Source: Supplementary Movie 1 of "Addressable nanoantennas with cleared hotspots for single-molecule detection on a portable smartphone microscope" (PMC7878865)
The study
The authors build DNA origami scaffolds that hold two 100 nm silver nanoparticles with a free gap (the hotspot) between them, and test whether these nanoantennas make a dye in the gap easier to detect with cheap optics. There are no cells; everything is in vitro on glass.

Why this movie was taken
It is a basic test before any DNA-detection assay. Each nanoantenna is designed to carry one Alexa Fluor 647 dye (red) in its hotspot. Nanoantennas are fixed to a coverslip at low density, intended to give one per resolvable spot, in a photostabilizing buffer with enzymatic oxygen removal. A 638 nm laser illuminates an area of about 150 × 200 µm; a low-cost lens (NA 0.25, resolution about 1.2 µm) and a monochrome smartphone camera record the filtered emission. Single grey-scale panel; brightness is red fluorescence. The paper gives 80 ms per frame for such movies; many frames in this file are repeats. No clock or scale bar.

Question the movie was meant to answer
Can signal from dyes in the nanoantennas be seen with this microscope, and how does each signal behave over time under illumination?

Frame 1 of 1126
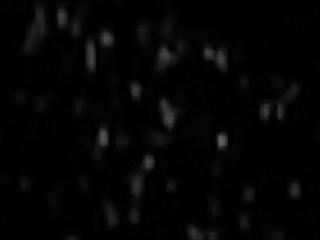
Each nanoantenna is a DNA origami scaffold fixed to glass, holding two 100 nm silver nanoparticles on either side of a gap designed to carry one Alexa Fluor 647. Under 638 nm light, the coupled plasmons of the silver pair concentrate the field in that gap and can also speed the dye's radiative decay, so the dye cycles faster and sends out more photons per second. Oxygen removal slows photo-oxidation, and the photostabilizer should return the dye from triplet and radical dark states. The experiment asks whether that output reaches a phone camera, and whether each source then stays on, blinks or bleaches.

Many dyes are already emitting: a few dozen separate spots stand above a nearly black background. Their output differs widely, from one bright compact spot right of centre to barely visible ones. Probable reasons are gap geometry, dye position, scaffolds carrying only one particle, and uneven illumination or focus. Several signals are elongated or paired, which could be neighbouring nanoantennas closer than the 1.2 µm resolution, although lens aberration would also stretch spots. One frame cannot show that a spot is one dye; abrupt, single-step switching off would support that, whereas several steps or gradual dimming would suggest multiple emitters.

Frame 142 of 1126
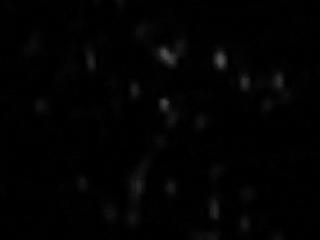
The dyes are dropping out one at a time, as expected if each photobleaches or enters a long dark state by chance: roughly 48 detectable spots have become about 28. The brightest compact source, right of centre, held its output and then fell to background within two movie frames near frame 38. One member of the upper-right pair had gone by about frame 20, while its partner kept emitting and ended brighter. The source at the right edge went out abruptly near frame 60, and a strong one below centre dropped to a weak remnant near frame 80.

Some losses came in stages. The source left of centre fell to less than half its output near frame 88, held there for about twenty frames, then vanished. Two successive levels suggest two emitters in one spot, or one dye passing through a dimmer state. The lower half of the elongated central signal fell to about a third while its upper half stayed on, which supports at least two unresolved emitters there.

Because neighbours differ in timing, a laser or focus drift cannot explain these losses, although a nanoantenna detaching could. The weak dyes toward the right flickered from frame to frame without reaching background, so they give no secure example of a dark state and return.

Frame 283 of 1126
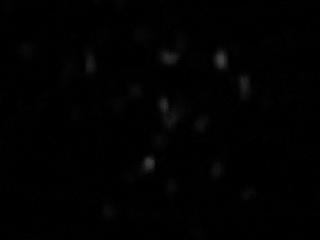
The population keeps shrinking, from about 28 detectable spots to about 13, mostly by abrupt losses. The upper-central cluster lost nearly two thirds of its output in one drop near frame 155 and then stayed at the lower level. That fits its strongest dye bleaching or entering a long dark state while others carry on, so the cluster holds several emitters. The outer dye toward the right edge kept its output until it went dark within two movie frames near frame 176. The far-left dye brightened and then went out near frame 240, and a lower-left source vanished near frame 280.

One dye switched back on. Below centre, a compact source appeared between two stored frames near frame 192 and stayed on, at the same place where a strong source had gone dark about 110 frames earlier. Return to the same place with similar output favours the same dye leaving a long dark state over a new nanoantenna binding there. The elongated signal just below it went out a few frames later. A dark spot is therefore not proof of bleaching; only lasting darkness would favour it.

The upper-right dye now wanders between stronger and weaker output for tens of frames at a time, while the central source keeps a steady level apart from single-frame dips.

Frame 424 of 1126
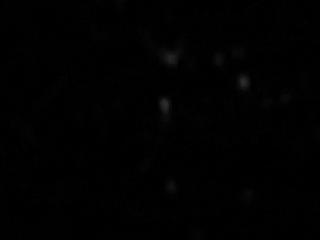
Losses are outpacing recoveries, leaving about five detectable spots. The compact source below centre kept its full output and then went out within two movie frames near frame 324, so its late switch-on lasted about 130 frames. The dye on the left did the same near frame 334, and a lower source right of centre had gone by about frame 310. Abrupt loss fits a single dye bleaching or entering a long dark state, though detachment of the nanoantenna is possible.

The upper-right dye instead alternates between strong and weak output in spells of tens of frames, ending weak. Its neighbour below scatters from frame to frame around a nearly constant mean, so a shared laser or focus change cannot explain those spells. Switching into dark states faster than one exposure, with a rate that changes over time, would produce such intermediate levels.

Near frame 414 the lower emitter of the central pair dropped to a trace while the upper kept its output, which supports two independent sources. The weak source to the pair's right went out at the same moment. That could be coincidence, or both signals may have come from one emitter blurred by the lens.

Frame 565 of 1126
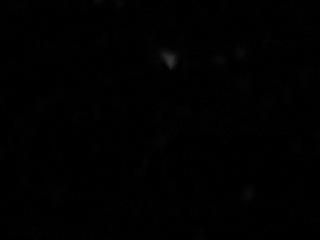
The active population has shrunk again, and the unresolved upper-central cluster is now the strongest source. The central source fell in stages: it dropped to about half near frame 456, held that level for almost twenty movie frames, dropped again near frame 474, and sank to a faint trace by frame 500. That intermediate level could be a second emitter in the same spot, or a dye blinking faster than one exposure, so this loss cannot be counted as a clean single step.

The upper-right dye flared to several times its weak level between about frames 457 and 473, then fell back. Its neighbour below showed no matching change and stayed bright through most of the flare, so laser or focus did not cause it. The neighbour kept its usual fluctuating output until it dropped to a trace within a few frames near frame 550. That loss fits bleaching or a long dark state.

The cluster lost its upper-right arm near frame 494 while its core kept emitting, which again points to separate emitters. A source near the upper-right corner switched on near frame 462 and went off near frame 560, consistent with a dye leaving a long dark state for about 100 frames. The lower-central dye was lost near frame 558, while the lower-right dye persists weakly.

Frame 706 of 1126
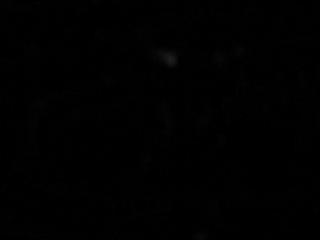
Few emitters are left, and two of them dominate in different ways. The upper-central cluster emits steadily, its core weakening by only about a fifth and never going out. The upper-right dye spends most of its time weak and fires in bursts. It rose between about frames 577 and 599, broken by a short weak spell, then flashed near 633 and rose again near 661-667 and 687-695, each time at the same place. At its brightest it outshone the cluster. The cluster did not follow these bursts, so laser or focus changes are not the cause; a dye moving between a mostly dark and a mostly emitting condition on an attached nanoantenna would do this.

The cluster's upper-right arm reappeared only as brief flashes near frames 585 and 613. An arm that comes and goes while the core keeps emitting strengthens the case for several unresolved dyes, probably on clustered nanoantennas. The cluster's persistence is therefore not evidence for one unusually stable dye.

The lower-right dye nearly vanished for about ten frames, returned at the same place, then went out near frame 636 and stayed undetected. That return points to a reversible dark state; the final loss could be bleaching or a longer dark period. Other faint patches sit too near the compression noise to count as recoveries.

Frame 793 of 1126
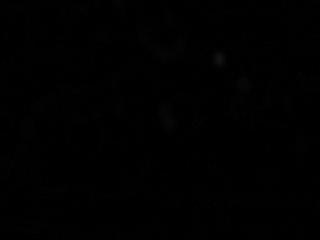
Long dark intervals now dominate, and the upper-central cluster has finally lost its strong output. It kept its level until it fell almost to background within about two movie frames near frame 734, leaving faint patches. That fits loss of the cluster's last strong dye, by bleaching or a long dark state.

Right of centre, a compact source then switched on near frame 748, well above everything else, held its output for about 24 frames and went out near frame 772 with no dim stage seen. It sits at the site of the brightest starting source, within a small fraction of a spot's length, and reached about four fifths of its output. That site had been dark for about 710 frames. A chance landing by another nanoantenna at the same place and strength is unlikely, so the first dye probably was not bleached but held in a long dark state; a second dye on the same nanoantenna is the main alternative.

The upper-right dye kept giving short, weak bursts at one place and is the brightest source at the end, which supports blinking on an attached nanoantenna. A source just to its right flashed near frames 711 and 717, then fell to background by about frame 757. The faint elongated central signal also persists weakly.

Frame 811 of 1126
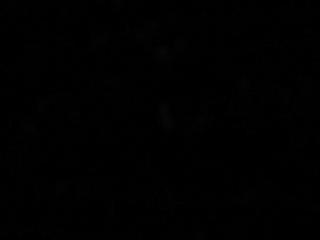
The last clearly detectable dye, the inner source right of the upper-central cluster, has switched off. It fell to background within four movie frames and stayed dark to the end of the interval. A dye below and outside it kept its weak output across that drop, so the laser or focus did not cause it. Loss this abrupt fits one dye bleaching or entering a dark state. Because this dye had already recovered several times, the short darkness here cannot tell the two apart, and its nanoantenna could also have detached.

What remains sits only a few grey levels above background. The elongated central signal and the cluster's faint patches flicker from frame to frame around unchanged weak averages, with no lasting loss or gain. That could be weakly emitting dyes blinking faster than the camera, or a steady glow from the silver or leaked light that compression erases and restores. A single flash near the right edge was equally brief and is not a secure switch.

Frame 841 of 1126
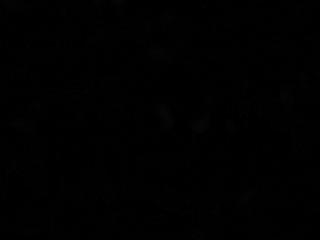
No dye returned to strong output over this interval, so the nanoantennas' dyes are either bleached, in long dark states, or emitting near the camera's detection limit. The elongated central site brightened along its whole length in one brief flash near frame 835, then fell back to its usual weak level. Both ends rising together for so short a time does not separate two dyes, and the average output of the site has not changed. The upper-central cluster likewise keeps its faint average, so it has neither recovered nor gone dark.

The clearest sign of a dye waking up is to the right of the central signal. A faint patch there rose above background near frame 833, stayed slightly raised and ended a little brighter, at the site of a dye that had earlier gone dark. Its gain lasted over several frames instead of appearing once, as expected if a dye were leaving a long dark state for short moments, though it is still too weak to call a secure switch.

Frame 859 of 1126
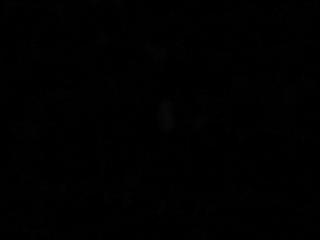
The weak dye to the right of the central signal is emitting again, but only in short bursts. Its patch sharpened into a compact spot near frame 845, dropped within two movie frames, and stayed weakly above background to the end. This supports the earlier suggestion of a dye leaving a dark state at its old site. It never approached the output of the early emitters, perhaps because it was on for only part of each exposure or sits in a weaker hotspot.

The central site flashed as well. Its upper end was the stronger near frame 843 and its lower end near frame 849, when the lower end was briefly the brightest spot in the field; by frame 859 the whole length was on. Flashes led by different ends modestly favour two emitters there. Because the central flashes and the neighbour's came at different frames, a common laser or focus change cannot produce them, although each lasted only a frame or two and compression can sharpen such weak light. The upper-central cluster stayed faint without a clear switch.

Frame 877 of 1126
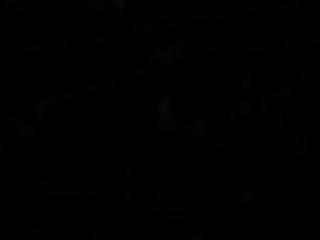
The weak dye to the right of the central signal came back at the same place, so its dimming at the end of the last interval was probably a dark state rather than bleaching. It rose to a compact spot near frame 863, stayed raised for one more stored frame, then faded and ended weakly visible, which fits a blinking dye on a nanoantenna still attached to the glass.

The central signal was weak while this neighbour peaked, so a general laser increase is not the cause. It then flashed first at its lower end, near frame 873, and next at its upper end, at frame 877. That order modestly favours two emitters, though each flash lasted only one or two movie frames. The upper-central cluster brightened in one stored frame and fell back, too briefly to count as a switch.

A faint spot also appeared at the top edge, too late in the interval to show whether a dye has switched on.

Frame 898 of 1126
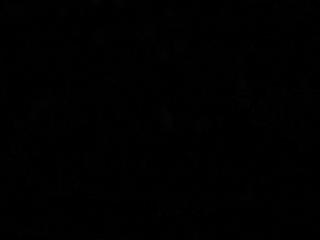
The weak dye to the right of the central signal rose once more at the same place, to a compact spot near frame 881, then dropped within two movie frames and stayed weak. Another return followed by loss fits continued blinking on an attached nanoantenna, and this darkness is too short to indicate bleaching.

The central signal was on along its length at that moment, slightly stronger at its upper end, and later flashed only at its lower end, near frames 887 and 899. Between flashes it sat at its usual trace, so its dimming is ordinary flicker and not a new loss. The upper-central cluster gave one brief flash near frame 889, when the right-hand dye was weak, which argues against a general fall in laser power or focus.

The spot at the top edge kept emitting for several frames, then faded and did not develop into a lasting switch-on. No source here stays strong for long, so the remaining dyes are probably dark for most of each exposure, or the steadier part of this light is not from dyes at all.

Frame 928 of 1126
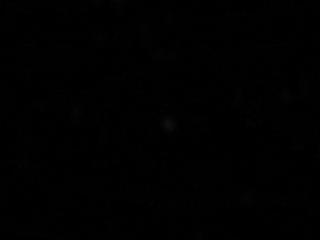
At least one weak dye was still switching. The dye to the right of the central signal was on again near frames 905-909 as a compact spot, faded over the next few movie frames and reached true background by about frame 915. It had stayed slightly raised for about 80 frames, so this looks like the end of one long spell of intermittent emission, by bleaching or a deeper dark state. The elongated central signal stayed on across that loss, which argues against a laser or focus change.

Toward the upper right, the dye that had gone dark near frame 550, below the old upper-right source, flashed once near frame 919 at its original place. A single brief flash is weak evidence, but the matching position makes a return from a long dark state plausible.

In the central signal, faint light along the whole length gave way in the last frames to a compact spot at the lower end, now the brightest in the field though far dimmer than the early sources. This modestly favours a separate lower emitter. The upper-central cluster showed only brief, faint changes of shape.

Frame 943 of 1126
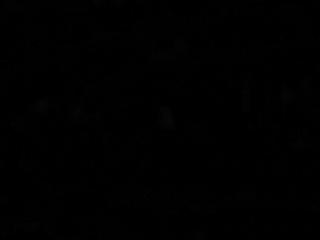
The lower end of the central site held its bright state only for a moment. Its compact spot fell to a faint trace within about three movie frames, as brief as its neighbour's bursts, and a weaker rise followed near frame 933. The elongated signal then sat at its usual faint level with both ends weakly on. A dye that spends only a small part of each exposure emitting would behave this way. So would a steady weak glow that compression sharpens in one frame and erases in the next, because the average output did not change.

The right-hand neighbour stayed at or near background, so its spell of emission has not resumed. Faint patches toward the far left ended slightly clearer, near sites that emitted early on. They rose only one or two grey levels, too little to count as dyes returning.

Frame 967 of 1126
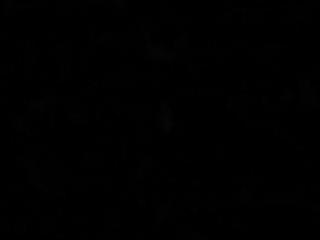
The lower end of the central site brightened again, so its earlier drop was not a permanent loss. It rose to a compact spot near frame 955 with the upper end weaker, was still on two movie frames later, fell to a faint streak by frame 959, and was weakly back by the end, again strongest at the lower end. This fits an attached dye that still cycles between emitting and dark states, each bright period now short and far dimmer than the early sources. The site's average is no higher than before, so a weak steady glow with compression flicker remains possible.

The upper-central cluster kept a faint, shape-changing patch while the central signal was lowest, so a general laser or focus drop is an unlikely cause. A spot at the top edge flashed briefly near frame 951, where one had appeared earlier, and faint patches near the lower centre did not rise enough to count as dyes switching on. The right-hand neighbour stayed dark.

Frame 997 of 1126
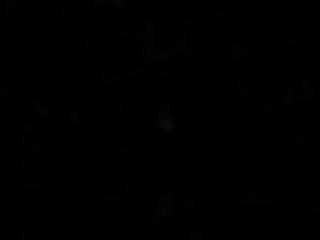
The central site flashed three times, each time with a different share of its two ends. Near frame 975 mainly the upper end was on. Near frame 987 both ends were about equally strong with a dip between them, the clearest sign for some time that two sources lie here. At the end mainly the lower end was on, as a compact spot. Between flashes the signal sank to its usual trace. Changing shares fit two attached dyes blinking independently, though every flash lasted only a frame or two and compression can reshape such weak light.

The upper-central cluster also flashed, near frames 981 and 991. These flashes fell between those of the central site, so a common laser or focus change cannot explain both, and at least one emitter probably remains there. Its average output is unchanged.

Just right of the old upper-right dye, a patch that had been at background rose by about a grey level and stayed raised. It is too weak to call a switch, but unlike the flashes it lasts. A faint patch near the bottom edge stays too near noise to count.

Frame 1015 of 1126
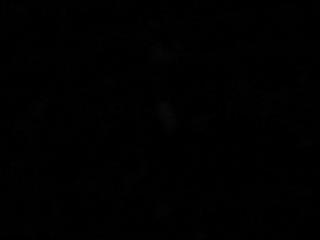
The central site still emits, but only weakly and in flashes, so its dyes are at most intermittently active. Its compact lower spot lasted into the next stored frame and was gone within about four movie frames, leaving a faint streak. The signal sank almost to background near frames 1009-1011, then came back along its whole length at frame 1013 with the lower end slightly stronger; two frames later the ends were about even. Blinking dyes on attached nanoantennas would do this, though the shift between ends is small at this signal level.

Both ends have now dipped and returned together several times, which two independent dyes would do only by coincidence. Steady weak emission intermittently erased by compression could explain part of this rhythm. The upper-central cluster kept a faint patch when the central signal was lowest, which argues against a general laser or focus loss.

The right-hand neighbour's site shows only a faint patch at the end, and the source near the bottom edge faded, neither a secure switch.

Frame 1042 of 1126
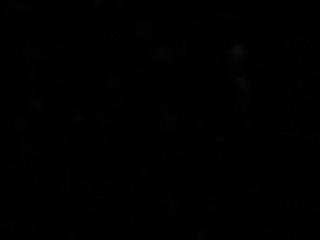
Two sources in the upper right have probably left long dark states. The dye that lay below the old upper-right source flashed near frame 1023, then came and went, and was on again at the end. Above it, a patch just to the right of the old upper-right dye rose weakly from about frame 1029 and reached a compact spot near frame 1041, the brightest in the field. It matches the faint outer source that had flashed near frames 711 and 717, not the strong upper-right dye, whose own site stayed at background. Both emit at sites used before, so these dyes were probably dark rather than bleached, though they are far weaker than the early sources.

The central site flashed along its length near frame 1027, mainly at its upper end, sank, returned near 1033, and was only a trace when the upper-right spot peaked. Opposite changes argue against a shared laser or focus cause, although compression may exaggerate the exchange at these levels. The ends again rose and fell largely together, so this adds little to the evidence for two dyes there. The upper-central cluster stayed faint.

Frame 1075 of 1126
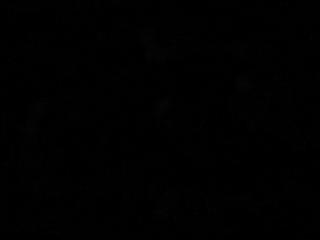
The outer upper-right source's return was brief: its compact spot fell to a faint patch within two movie frames. It flashed weakly again near frames 1053 and 1059, so it had not bleached, and then stayed near its faint level. The dye below it gave separate short rises, near frames 1047 and 1069, and is weakly on at the end. Rises at different frames in two neighbours rule out a shared laser or focus cause and fit blinking dyes on nanoantennas that stayed attached.

On the left, a spot flashed once near frame 1053 at the place where a strong source had gone dark around frame 108. One stored frame cannot prove a return, but the matching place makes a dye leaving a very long dark state possible. The upper-central cluster gave one compact flash near frame 1063, then sank back to a bent, faint patch.

The central site flickered around its usual weak average, with its lower end usually the stronger and mainly the upper end on in the last frame. All these signals are only a few grey levels above background, where compression can reshape them, so patches near the left edge and bottom are not secure recoveries.

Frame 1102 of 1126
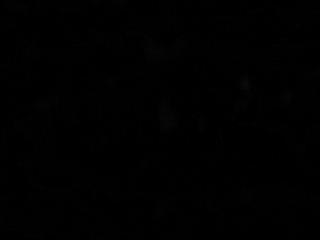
The dye below the old upper-right source is still cycling through dark states rather than bleached. After a brief rise near frame 1083 it sank close to background. It then came back at the same place near frame 1095 and stayed on to the end of the interval as a compact spot, the brightest in the field though far dimmer than the early sources. This rise, kept over several frames, is more convincing than the single-frame flashes elsewhere, and fits a dye on a nanoantenna that stayed attached. While it was low, the central site and upper-central cluster kept emitting, so a general laser or focus loss is unlikely.

The cluster gave one bright compact flash near frame 1085, stronger than that dye at the time, and was a diffuse patch again two movie frames later. It shows that some emission remains there, but one frame is not a secure switch.

The central site stayed at its weak average, now one end and now the other slightly stronger, which compression could produce at this level. The central signal's right-hand neighbour shows at most a faint patch, and the left-edge patches are not recoveries.

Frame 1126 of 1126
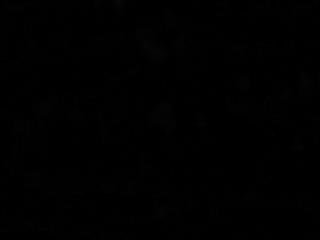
A dye was still switching weakly when the movie ended, so the population had not fully bleached. The dye below the old upper-right source held its compact signal until about frame 1105 and fell to background by frame 1109. It returned at the same place near frame 1115 for several frames and ended faint. Repeated returns at one site favour reversible dark states on an attached nanoantenna. The upper-central cluster kept a faint streak during the drop, arguing against a general laser or focus loss.

On the left, a compact spot appeared in one stored frame near 1117 while the central signal was near background, and was gone two frames later. It coincides with one of the video's regular compression resets, so it is weak evidence for a dye leaving a dark state. The central signal ended as a diffuse patch too weak to separate its ends.

Overall, the phone detected the strong early emitters clearly. Many switched off in one abrupt drop, as single dyes do, while some dropped in two stages and so held more than one emitter or a dimmer state. At least two strong sources came back at their original places, so even long darkness does not prove bleaching.

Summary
Each nanoantenna holds two silver nanoparticles around a gap designed to carry one Alexa Fluor 647. Under 638 nm light, the particles concentrate the field in the gap, so the dye should emit more photons until it enters a dark state or bleaches. The movie has no clock, and repeated frames make real times uncertain, so I give frame numbers.

At frame 1, about 48 spots emit at very different strengths. The number falls to about 28 at frame 142, 13 at 283, 5 at 424 and 2 at 706. The brightest, right of centre, goes dark abruptly near frame 38, and neighbours follow at different times, so shared laser or focus changes cannot explain the losses. The upper-central cluster lasts longest among the strong sources, dropping near frames 155 and 734. A source at the brightest starting site comes back between frames 748 and 772, and the last clear dye goes out near 796. Afterwards only weak emission remains, a few grey levels above background, to frame 1126.

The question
Yes for detection: the phone microscope shows separate fluorescent signals at frame 1, and most are gone by frame 706, so they are not fixed background. Their behaviour is also visible. Many fall to background within about two movie frames, such as the brightest near 38 and the below-centre source near 324. Others drop in two stages, such as the one left of centre near 88 and 108. One-step losses fit single dyes; staged losses suggest two emitters, or a dimmer state of one. The paper's second recording shows the same decline, from about 39 sources to 2.

The movie does not prove one dye per spot. It has no antenna-free or dye-free control, so it cannot show that silver enhancement makes detection possible. I give the one-frame flashes after about frame 797 little weight, because the video's brightness resets every 30 frames and compression reshapes weak light.

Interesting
The system is DNA, silver and dye, so these are photophysical observations.

First, strong sources return after long darkness. The below-centre one goes out near frame 80 and returns near 192; the brightest is dark for about 710 frames before its return near 748. Both come back at their old places with most of their old output, so binding of a new nanoantenna is unlikely. The related dye Cy5 has long-lived thiol-bound dark states that recover thermally or under light [PMC13197066]; whether this buffer contains a thiol is unknown. Fairly sure of a dark state, unsure which. Test by varying the photostabilizer and attempting violet-light reactivation.

Second, the upper-central cluster loses nearly two thirds of its output near frame 155, an arm near 494 and its core near 734. Several dyes on aggregated nanoantennas would explain this. Fairly sure of multiple emitters, unsure of aggregation. Test by electron microscopy of the same site.

Third, the central site glows faintly from about frame 500 to the end with no lasting step, flickering independently from one frame to the next. It may be weakly enhanced dyes, silver luminescence or leaked light, so a two-dye reading there is tentative after frame 500. By contrast, the dye right of it (frames 833-913) and one in the upper right (frames 1095-1105) stay raised for several frames, so they are the best late candidates for real switching. Low confidence. Test with raw video, dye-free nanoantennas, and emission lifetimes.

